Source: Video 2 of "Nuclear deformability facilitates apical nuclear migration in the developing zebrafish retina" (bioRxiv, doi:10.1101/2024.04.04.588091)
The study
The authors raise Lamin A, a nuclear envelope protein normally scarce in this tissue, in the retinal neuroepithelium of living, anaesthetised zebrafish embryos, and ask whether nuclear properties affect how nuclei behave in densely packed, elongated cells.

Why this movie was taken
To compare individual nuclei in three conditions: control, a heat-shock line overexpressing Lamin A across the tissue, and a mosaic with Lamin A overexpressed in single cells. These probably play one after another in a single panel, each with a title card; the first card reads Control. Cyan is GFP-PCNA, a nuclear cell-cycle marker that forms bright dots (replication foci) in S phase. Magenta is LMNA-mKate2, marking overexpressing nuclei. The control card also lists mKate2-Utrophin, which labels F-actin and was used to find the apical surface; its display colour is not stated. A red dot marks the nucleus followed. Light-sheet imaging at about 26-36 hours post-fertilization, maximum projections rotated so the cell axis is vertical, 1 min between frames. Scale bar 10 µm. The printed clock probably restarts for each condition.

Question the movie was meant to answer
How does the marked nucleus move along the cell axis over time in each condition, and how do its PCNA signal and shape change?

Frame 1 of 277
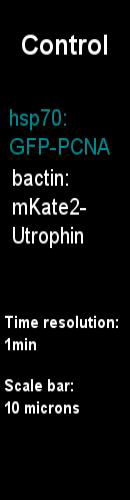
The retinal neuroepithelium of a zebrafish embryo at about 26-36 hours is a pseudostratified sheet: each progenitor is a thin, elongated cell spanning from apical to basal surface, and its nucleus is usually the widest thing in it, so nuclei pack at many depths. In this tissue, nuclei are known to drift through G1 and S phase, then travel rapidly to the apical surface in G2, where the cell rounds up and divides. Other work attributes that apical move in the zebrafish retina mainly to actin-based forces, which push a nucleus through narrow spaces between neighbours. Nuclear deformability could therefore matter, and Lamin A, normally scarce here, generally stiffens the nuclear envelope. Raising it tests whether a probably stiffer nucleus still deforms and reaches the apical side, and the mosaic asks whether the effect belongs to the nucleus itself or to its surroundings.

GFP-PCNA should report cycle stage: replication foci in S phase, an even nuclear signal in G2, and dispersal through the cell once the envelope breaks down in mitosis. This opening card names only the control reporters, heat-shock-driven GFP-PCNA and mKate2-Utrophin for F-actin. No cells are visible yet, so the cycle stage, position and shape of the control nucleus remain unknown.

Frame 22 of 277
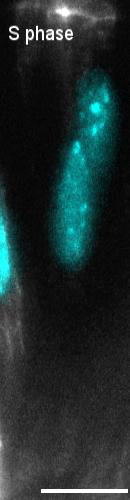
The control nuclei are replicating their DNA, and the frame's own label confirms S phase: GFP-PCNA, the sliding clamp that holds polymerase on DNA, gathers into discrete foci over a weaker nuclear haze. The few large foci in the more apical part suggest late S phase, when heterochromatin is usually copied, while the basal part carries smaller, fainter dots. The signal runs about 23 µm along the cell axis and only about 5 µm across, with a notch where its outline steps sideways. That is long for one retinal nucleus, so these are probably two elongated nuclei overlapping in the projection, though a single bent nucleus is not excluded.

mKate2-Utrophin, shown in greyscale, marks an actin-rich apical surface, probably the junctional belt, with the nearest nuclear tip about 6 µm below it. The narrow nuclear shapes fit confinement by mostly unlabelled neighbours. No tracking dot is visible yet, and one time point cannot show movement.

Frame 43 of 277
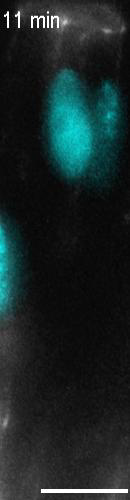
The more basal control nucleus has finished replication and started its G2 run toward the apical surface. Its GFP-PCNA foci are gone, leaving an even nuclear signal, as expected when the clamp comes off replicated DNA. Between 1 and 11 min its centre rises about 6 µm, speeding up from roughly 0.3 to nearly 1 µm/min, and its tip ends about 5 µm from the actin-rich surface. The neighbour keeps its foci and stays at much the same depth, as does the nucleus at the edge, so tissue drift cannot explain the climb.

The two nuclei are now clearly separate, and the basal one, not the apical one I called late S phase, finished first. It is also shorter, from about 15 to 13 µm, and slightly wider, so it probably reshapes as it slides past its neighbour. An actin push from behind would fit, but the Utrophin haze basal to it is too faint to show this.

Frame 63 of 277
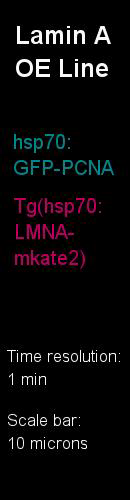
The control nucleus completes its apical run and its cell enters mitosis. From 11 to 21 min its centre climbs at about 0.6 to 0.7 µm/min, its tip reaching the actin-rich surface by about 21 min; the basal end then follows until 24 min. It narrows to an apical taper at 18 min and looks slightly bent at 24 min, so it is probably compliant enough to mould to tight gaps. GFP-PCNA drops abruptly at 27 min and by 28 min is spread through a cell broad at the apical end and tapering basally, so the envelope has broken down. Utrophin-labelled F-actin then flares at the basal taper, and from 28 to 30 min this bright actin moves about 4 µm apically as the taper shortens and the cell rounds. Because it appears strongly only after arrival, it probably reflects mitotic reshaping rather than the force that drove the climb. The neighbour stays deeper and its foci fade, so it may also have finished S phase.

This sets the control baseline. The next card introduces tissue-wide, heat-shock-driven LMNA-mKate2, with no actin reporter listed, so the apical surface will be harder to place.

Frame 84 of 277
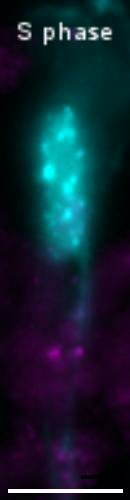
In the Lamin A line, the followed nucleus is replicating its DNA. GFP-PCNA gathers into foci of mixed size, several of them large, so the cell is probably in mid to late S phase, comparable to the control's start. Raised Lamin A therefore has not prevented replication foci from forming here. The nucleus is about 13 µm long and 4 µm wide, close to the control's proportions, so any stiffening has not visibly rounded it at rest. Faint cytoplasmic GFP-PCNA traces a thin basal process, showing how narrow the cell is away from its nucleus.

LMNA-mKate2 is weak and patchy, mostly basal to this nucleus and in its surroundings, with two bright puncta that may be lamin aggregates. No clear rim outlines the followed nucleus; strong PCNA signal could mask one, so its own Lamin A level is uncertain. Without an actin marker, the distance to the apical surface cannot be measured, and movement is still untested.

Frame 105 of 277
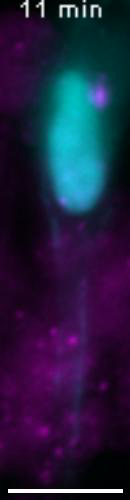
The followed nucleus in the Lamin A line has finished replication and is now in G2, but on the dated part of the movie it has hardly begun to travel. Its GFP-PCNA foci are gone, leaving an even nuclear signal by 1 min. It lies about 2.5 µm more apically at 1 min than in the S-phase still, but the time between them is not shown and the control shifted by a similar amount. By 11 min its centre has risen only about 1 µm more, nearly all of it after 4 min, against roughly 6 µm in the control over the same clock interval. Several surrounding LMNA-mKate2 puncta also shift apically, so part of this rise may be tissue drift.

The nucleus stays about 12 µm long, but its apical half narrows while its basal end becomes broad and rounded, so it still deforms. A stiffer nucleus catching between crowded neighbours could explain the slow start, as could a weaker or later push. A small lamin punctum keeps its place at the basal edge as the nucleus rises, probably on its own envelope, making Lamin A expression here more likely. The large body beside the apical end shifts relative to the nucleus, so it is probably separate.

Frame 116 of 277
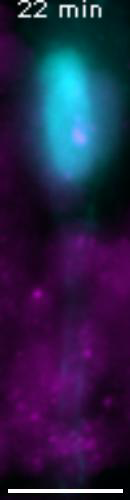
The followed nucleus in the Lamin A line remains in G2 and climbs in two separate steps. Its centre rises about 1.5 µm between 12 and 15 min, loses about half of that and waits until 19 min, then rises nearly 2 µm by 22 min, roughly 0.6 µm/min. That approaches the control's speed, so the Lamin A nucleus can still be moved quickly; what differs so far is how often it stops and slips. Surrounding LMNA-mKate2 puncta show no uniform apical shift during the second step, making tissue drift an incomplete explanation.

The broad basal end has slimmed and the nucleus has shortened slightly, to about 11 µm, so it still reshapes. The small basal punctum travels with it, further supporting an origin on its own envelope. The larger one slips basally along its side, and a dim neighbouring nucleus becomes visible there, probably its owner. Waiting for such a neighbour to clear could explain the pause, as could late or intermittent force. Nuclear GFP-PCNA remains confined, so mitosis has not begun.

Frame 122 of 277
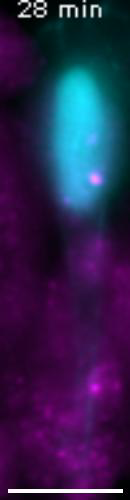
The followed nucleus in the Lamin A line loses its gain and slips back basally. From 22 to 28 min its centre falls steadily by about 2.2 µm, almost cancelling the earlier 2.4 µm climb. A conspicuous lamin punctum beside its basal process and the edge of the LMNA-mKate2-rich region also shift basally, by roughly 3 µm, so tissue drift probably explains much of this retreat; some other puncta barely move at first, so a true backward slide is not excluded. Either way, the nucleus makes no clear net apical progress, and part of the climb I credited to it may also have been drift.

GFP-PCNA remains even and nuclear, so the cell is still in G2, whereas the control had entered mitosis by this clock time. The nucleus stays elongated, about 12 µm long. The small basal punctum keeps its place at the edge, while the larger one slides farther basally along it, still consistent with a separate neighbour, whose dim outline beside the nucleus fades.

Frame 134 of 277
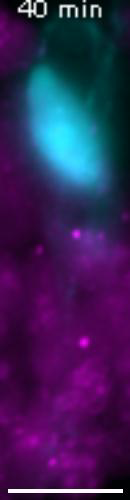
The followed nucleus in the Lamin A line makes a second slow climb, then is deflected. From 28 to 38 min its centre rises about 2.5 µm, roughly 0.3 µm/min and half the control's pace. By 40 min it drops about 1.5 µm, tilts, and its apical half narrows to one side. A rounded dark area edged by faint GFP-PCNA now abuts the flank facing away from that tip, probably an unlabelled neighbour, perhaps rounding for mitosis, that displaces it. The deeper puncta do not drop with it, so tissue drift explains this retreat poorly.

GFP-PCNA stays even and nuclear, so the cell is still in G2, 12 min after the control had entered mitosis. The nucleus bends yet remains about 12 µm long, so Lamin A has not made it rigid.

The large LMNA-mKate2 punctum moves basally clear of the nucleus, confirming it is separate. The small basal punctum can no longer be followed, which weakens my evidence for Lamin A on this envelope.

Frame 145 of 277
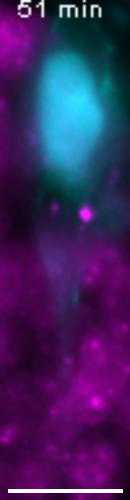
The followed nucleus in the Lamin A line is squeezed against the obstacle on its apical side, then moves into that space. It straightens from its tilt by 44 min with no clear gain, and at 47 min its apical end is blunt and notched where the dark rounded area presses on it. From 48 to 50 min a dimmer, rounded cap extends from the blunt end while the centre hardly moves; by 51 min the cap has filled with GFP-PCNA and the centre has risen about 1.5 µm in all, most of it in the last minute. The nucleus may therefore push a narrow front forward and then follow, although overlap with the neighbour could make the cap look dim. Deep LMNA-mKate2 puncta do not rise with it, though one just basal to it does, so local tissue movement may contribute. The neighbour may be dividing or yielding; neither is resolved.

The nucleus shortens from about 12 to 10 µm, then re-extends to about 11 µm and widens, so it remains deformable. GFP-PCNA is still nuclear, and its softer, broader outline at 51 min comes without dispersal through the cell. A small lamin punctum reappears at the basal edge from 44 to 49 min, modestly restoring the case for Lamin A on this envelope.

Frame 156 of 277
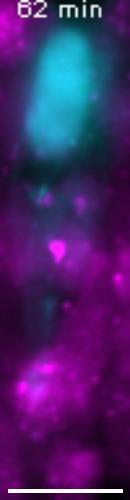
The followed nucleus in the Lamin A line is still in G2 and creeps apically. Its centre rises only about 2 µm in 11 min, roughly 0.2 µm/min against the control's 0.6, in a slow climb, a pause near 60 min and a small step by 62 min. GFP-PCNA stays even and nuclear more than 30 min after the control entered mitosis.

The nucleus loses its flank bulge, tilts and slims at 60 min, then broadens and shortens again. It can therefore be squeezed, probably by neighbours, yet gains little ground.

The bright lamin punctum basal to it rises until 58 min, then drops about 4 µm while the nucleus does not, so they are not firmly linked and tissue drift is not uniform. Deeper, an LMNA-mKate2-rich body brightens by 60 min, probably another nucleus shifting into the imaged volume; the faint GFP-PCNA over it probably belongs to the followed cell's thin basal process, which runs across it.

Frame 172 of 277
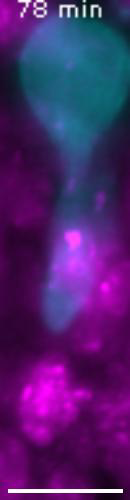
The followed nucleus in the Lamin A line finally enters mitosis after a long G2. It reaches its most apical position at about 66 min, some 1.6 µm above its place at 62 min, then wavers by about 1 µm without further gain and shortens to about 10 µm, with GFP-PCNA still confined at 71 min. By 72 min the clamp is dim and spread through the whole cell, so the envelope broke down within that minute, roughly 45 min later than in the control. Lamin A has therefore accompanied a slow, interrupted journey without preventing mitotic entry. The cell probably lies at the apical surface, but no actin marker confirms it.

The cell body rounds, its neck narrows, and the basal process swells to about 4 to 5 µm wide, perhaps as cytoplasm is displaced basally. A diffuse LMNA-mKate2 haze accompanies GFP-PCNA, as disassembled lamin would, strengthening the case for expression here, although neighbours overlap. Division is not yet visible.

The deeper lamin-rich nucleus stays put.

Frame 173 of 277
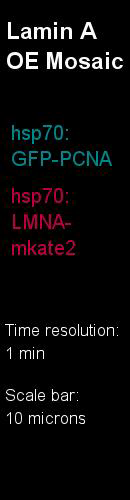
The tissue-wide Lamin A sequence ends with its cell still rounded in mitosis, about 9 to 10 µm across at 78 min, so the delayed nucleus reached mitotic rounding but its division was not seen. The new card introduces the mosaic, in which LMNA-mKate2 and GFP-PCNA are both heat-shock driven and Lamin A should be raised only in scattered cells, probably after DNA injection.

This tests where the delay comes from. If a stiffer nucleus is itself slow to squeeze through, a Lamin A nucleus among ordinary neighbours should also stall. If stiff, crowded neighbours are the obstacle, it should travel more like the control. Either outcome would rest on one nucleus per condition, and expression level may differ between cells. Sparse LMNA-mKate2 should make its owner easier to identify than before. No actin reporter is listed, so the apical surface will again have to be inferred. No mosaic cells are visible yet.

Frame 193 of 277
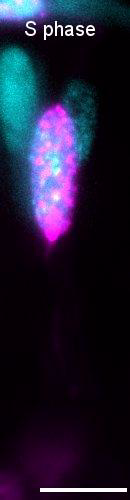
The mosaic opens with a Lamin A-overexpressing nucleus replicating its DNA among neighbours that carry little or no detectable LMNA-mKate2. GFP-PCNA forms a few bright central foci, and the frame's label confirms S phase; their size hints at a later stage, though dense lamin may hide smaller foci. This owner is unambiguous, unlike in the tissue-wide line: LMNA-mKate2 covers the nucleus in patches and concentrates at its basal tip. The patches probably reflect uneven lamin assembly or aggregation at the envelope.

The nucleus is about 16 µm long and 5 µm wide, tapering into a thin basal process, so high Lamin A has not prevented extreme elongation. Of the two adjacent nuclei, one has even GFP-PCNA, fitting G1 or G2, and the other is dim and finely speckled, possibly in S phase. Another co-labelled cell lies apically, so the mosaic is sparse but not limited to one cell. Whether this nucleus stalls is still untested.

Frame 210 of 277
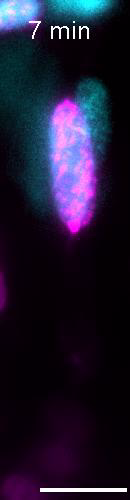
The Lamin A-overexpressing nucleus has finished replication and entered G2, but it has barely started toward the apical surface. Its central GFP-PCNA foci are gone by the first dated frame, 0 min, leaving an even signal beneath the LMNA-mKate2 patches; the bright spots still on one flank at 1 min probably come from overlap with the speckled neighbour. Its centre moves apically by about 1 µm at 2 to 3 min, drops nearly 2 µm by 5 min and recovers, so by 7 min the net gain since 1 min is only about 0.2 µm. The control also began slowly, so this is an early hint of a stall, not yet proof.

The nucleus keeps its length of 15 to 16 µm and its lamin-rich basal tip. Its 1 to 1.5 µm sideways shift after 4 min is largely shared by the speckled neighbour, so local tissue movement probably carries both.

The even-PCNA neighbour lies about 2 µm more apically by 1 min than in the S-phase still. Its compact signal gives way between 2 and 3 min to a dim haze that spreads from the apical side down along this nucleus. It was probably in G2 and has entered mitosis, although leaving the imaged volume is possible.

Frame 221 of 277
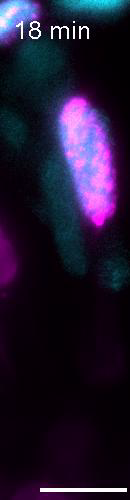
The Lamin A-overexpressing nucleus is stalled in G2: its centre shifts back and forth by about 1 µm, rising by 11 min, falling back by 14 min and rising again, for a net gain of only about 0.6 µm over 11 min. The control had climbed about 6 µm by 11 min, so the stall is now clearer. GFP-PCNA stays confined and free of replication foci.

The nucleus tilts by roughly 10° yet keeps its 15 µm length, and its larger lamin patches largely hold their arrangement. It turns almost as a rod, as a stiff envelope probably would, although its apical end becomes blunter.

Its neighbours are more mobile. The speckled nucleus slips basally about 2 µm by 14 min and is then largely hidden, while a dim, GFP-PCNA-labelled finger extends several micrometres basally along the opposite flank. That finger may be a passing nucleus or the swollen process of a mitotic cell. Movement among little-labelled neighbours favours a delay intrinsic to the Lamin A nucleus, though weak propulsion remains possible.

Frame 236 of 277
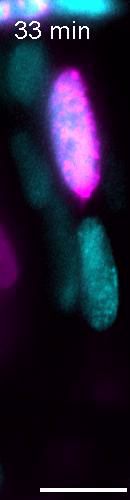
The Lamin A-overexpressing nucleus is still delayed in G2, but begins to gain ground in fits and starts. It rises about 2 µm by 23 min, loses nearly all of it by 26 min, then climbs in two steps to a net gain of about 3 µm over 15 min, roughly 0.2 µm/min against the control's 0.6. The flanking finger partly shares the mid-interval rise and fall, so tissue movement probably contributes. From 30 to 33 min, however, adjacent bodies move basally while this nucleus rises nearly 2 µm, so drift does not explain that step.

GFP-PCNA remains nuclear at 33 min, whereas the control was already mitotic at 28 min. The nucleus straightens but stays about 15 µm long, again behaving much like a stiff rod.

A little-labelled neighbour probably divides in the meantime. Where its dim apical haze had been, two compact bodies with even GFP-PCNA are distinct by 20 min, one apical and one beside the followed nucleus, as expected if daughter nuclei re-import the clamp, although nuclei entering the imaged volume could look alike. The more basal body lengthens and shifts basally by 33 min.

Speckled GFP-PCNA emerges from behind the basal end from about 22 min, and by 28 min a finely speckled nucleus lies just basal to the tip. It is probably the earlier S-phase neighbour, having slid past, although another speckled body lay nearby until 23 min. A gap of about 2 µm opens between them by 33 min, giving no sign that this neighbour pushes the followed nucleus apically.

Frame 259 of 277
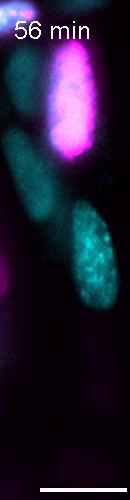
The Lamin A-overexpressing nucleus stays stalled in G2 for most of this interval, then makes its fastest climb yet. From 33 to 52 min it shifts back and forth by about 1 µm with little net gain, and the speckled neighbour shares several of these shifts, so they are probably tissue movement. Between 52 and 56 min its centre rises about 3 µm, near the control's pace. The speckled nucleus rises nearly 2 µm while adjacent nuclei move slightly basally, so drift explains only part, and the widening gap basal to it still argues against a push from that neighbour.

The pointed, lamin-rich basal end becomes blunt and the nucleus shortens from about 15 to 14 µm, so it is stiff but not wholly rod-like. The cause could be a basal push, release from confinement or early rounding. GFP-PCNA remains nuclear, 28 min after the control was mitotic.

LMNA-mKate2 becomes brighter and more continuous, probably through ongoing accumulation. The speckled neighbour's foci coarsen, fitting progress through S phase.

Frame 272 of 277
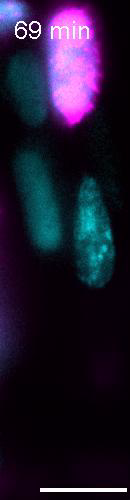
The Lamin A-overexpressing nucleus stalls again and then makes another fast climb, still in G2. Its centre barely moves from 56 to 65 min, then rises about 3.5 µm by 69 min, near the control's peak speed. Between 65 and 67 min the speckled neighbour rises 3 to 4 µm, about twice as far as this nucleus, so that step may be shared tissue movement. It then nearly stops while the Lamin A nucleus gains about 2 µm more, making drift a poor explanation for the second step. The even-PCNA neighbour moves basally, perhaps exchanging places.

During the stall, the nucleus stretches from about 14 to 15 µm; its basal end becomes pointed and its apical half narrows and shifts sideways by 62 min. It re-shortens to about 14 µm from 63 min, before and during the climb, consistent with squeezing through a tight gap, so it deforms more than a rod would.

The lamin coat looks patchy again from 62 min, so its earlier continuity was probably partly overlap or orientation. GFP-PCNA remains nuclear. The speckled neighbour's fewer, larger foci suggest late S phase.

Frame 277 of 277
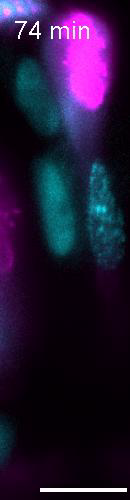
The Lamin A-overexpressing mosaic cell appears to enter mitosis at last. From 69 to 73 min GFP-PCNA stays nuclear and the nucleus shifts by about 1 µm up and back, a movement partly shared by its even-PCNA neighbour, so it makes no clear further climb. By 74 min the clamp has left the nucleus and spread along one flank and into the basal process, so the envelope barrier failed within about a minute, roughly 46 min later than in the control. The cell is broad apically and tapers basally like the control's mitotic cell, which favours mitosis; because only one frame shows the leak, a rupture of the envelope in G2 is not excluded.

LMNA-mKate2 mostly stays in a compact body that shortens abruptly from about 14 to 12 µm, with only a faint haze joining GFP-PCNA. In cultured cells, wild-type Lamin A begins to come apart at mitotic entry and is fully dispersed only by prometaphase (PMC11731451), so lamin that outlasts the barrier for a minute may be normal, though the excess could also slow disassembly.

Delay among little-labelled neighbours, close to that of the tissue-wide case, supports a cause within the Lamin A cell, probably nuclear stiffness. Slower cycling or weaker propulsion remains possible with one nucleus per condition. The apical surface is unmarked, and division is not seen.

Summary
Retinal progenitors span a crowded epithelium. After replication, a nucleus must squeeze past its neighbours to the apical surface, where the cell rounds and divides. Each followed nucleus began with GFP-PCNA replication foci, in an undated still, and had an even G2 signal by 1 min.

The control nucleus climbed about 6 µm by 11 min, reached the actin-rich surface by about 21 min, and its envelope broke down at 27-28 min. With tissue-wide Lamin A, the nucleus rose about 1 µm by 11 min, then climbed, slipped back and crept upward in turns; its envelope broke down between 71 and 72 min, and its cell was still rounded at 78 min. The mosaic Lamin A nucleus gained only about 1 µm by 11 min, swinging back and forth by as much, made fast climbs at 52-56 and 65-69 min, and lost its nuclear PCNA at 74 min.

Raised Lamin A therefore accompanied interrupted migration and a long G2, without preventing mitotic entry. A stiffer, harder-to-squeeze nucleus is the probable explanation.

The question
The movie answers the descriptive question partly. The control nucleus moves apically quickly and almost continuously, tapering near the surface (frames 43-63). The tissue-wide nucleus advances haltingly while bending, narrowing and shortening (frames 105-172). The mosaic nucleus mostly keeps its 14-16 µm length, with brief reshaping around climbs (frames 193-277). In all three, PCNA passes from foci to even signal to dispersal, but dispersal comes about 45 min later with Lamin A. No red dot is visible in any movie frame, so the followed nuclei were identified from the S-phase still onward.

Delay among little-labelled neighbours favours a cause within the cell. The surroundings can matter too: in a companion movie from the same study, a control nucleus transplanted into control tissue lost nuclear PCNA at 29 min, but control nuclei in Lamin A tissue kept it until about 50 min. One nucleus per condition, unmarked apical surfaces in both Lamin A sequences and shared tissue drift leave the cause unproven; stiffness and force were not measured.

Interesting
1. G2 lasted as long as the delayed journey. In the embryonic neural tube, losing vinculin both slows the apical move and arrests cells in G2 (PMC10609122), so the two can be linked, and Lamin A may also slow the cycle itself, perhaps through chromatin or DNA damage. The delay is clear in these cells; its cause is a guess. Test with a CDK1 activity sensor, damage markers and measured starting depths.

2. At 74 min GFP-PCNA had spread, yet LMNA-mKate2 stayed compact. Wild-type Lamin A normally disperses fully only by prometaphase, and blocking its mitotic phosphorylation delays this (PMC11731451). The lag may therefore be ordinary, or excess lamina may disassemble slowly and hinder chromosome segregation. I am moderately sure of the retention in this one frame, and unsure that it is abnormal. Test by imaging histone and Lamin A through division, with a phosphomimetic Lamin A.

3. The mosaic nucleus waited, then moved near control speed, stretching during the stall and shortening again before and during the 65-69 min climb. Propulsion may persist while neighbours gate passage. Confidence is low to moderate because drift contributes: the neighbour just basal to it rose even farther at 65-67 min. Test by labelling all membranes and F-actin, and by ablating a neighbour ahead of a stalled nucleus.

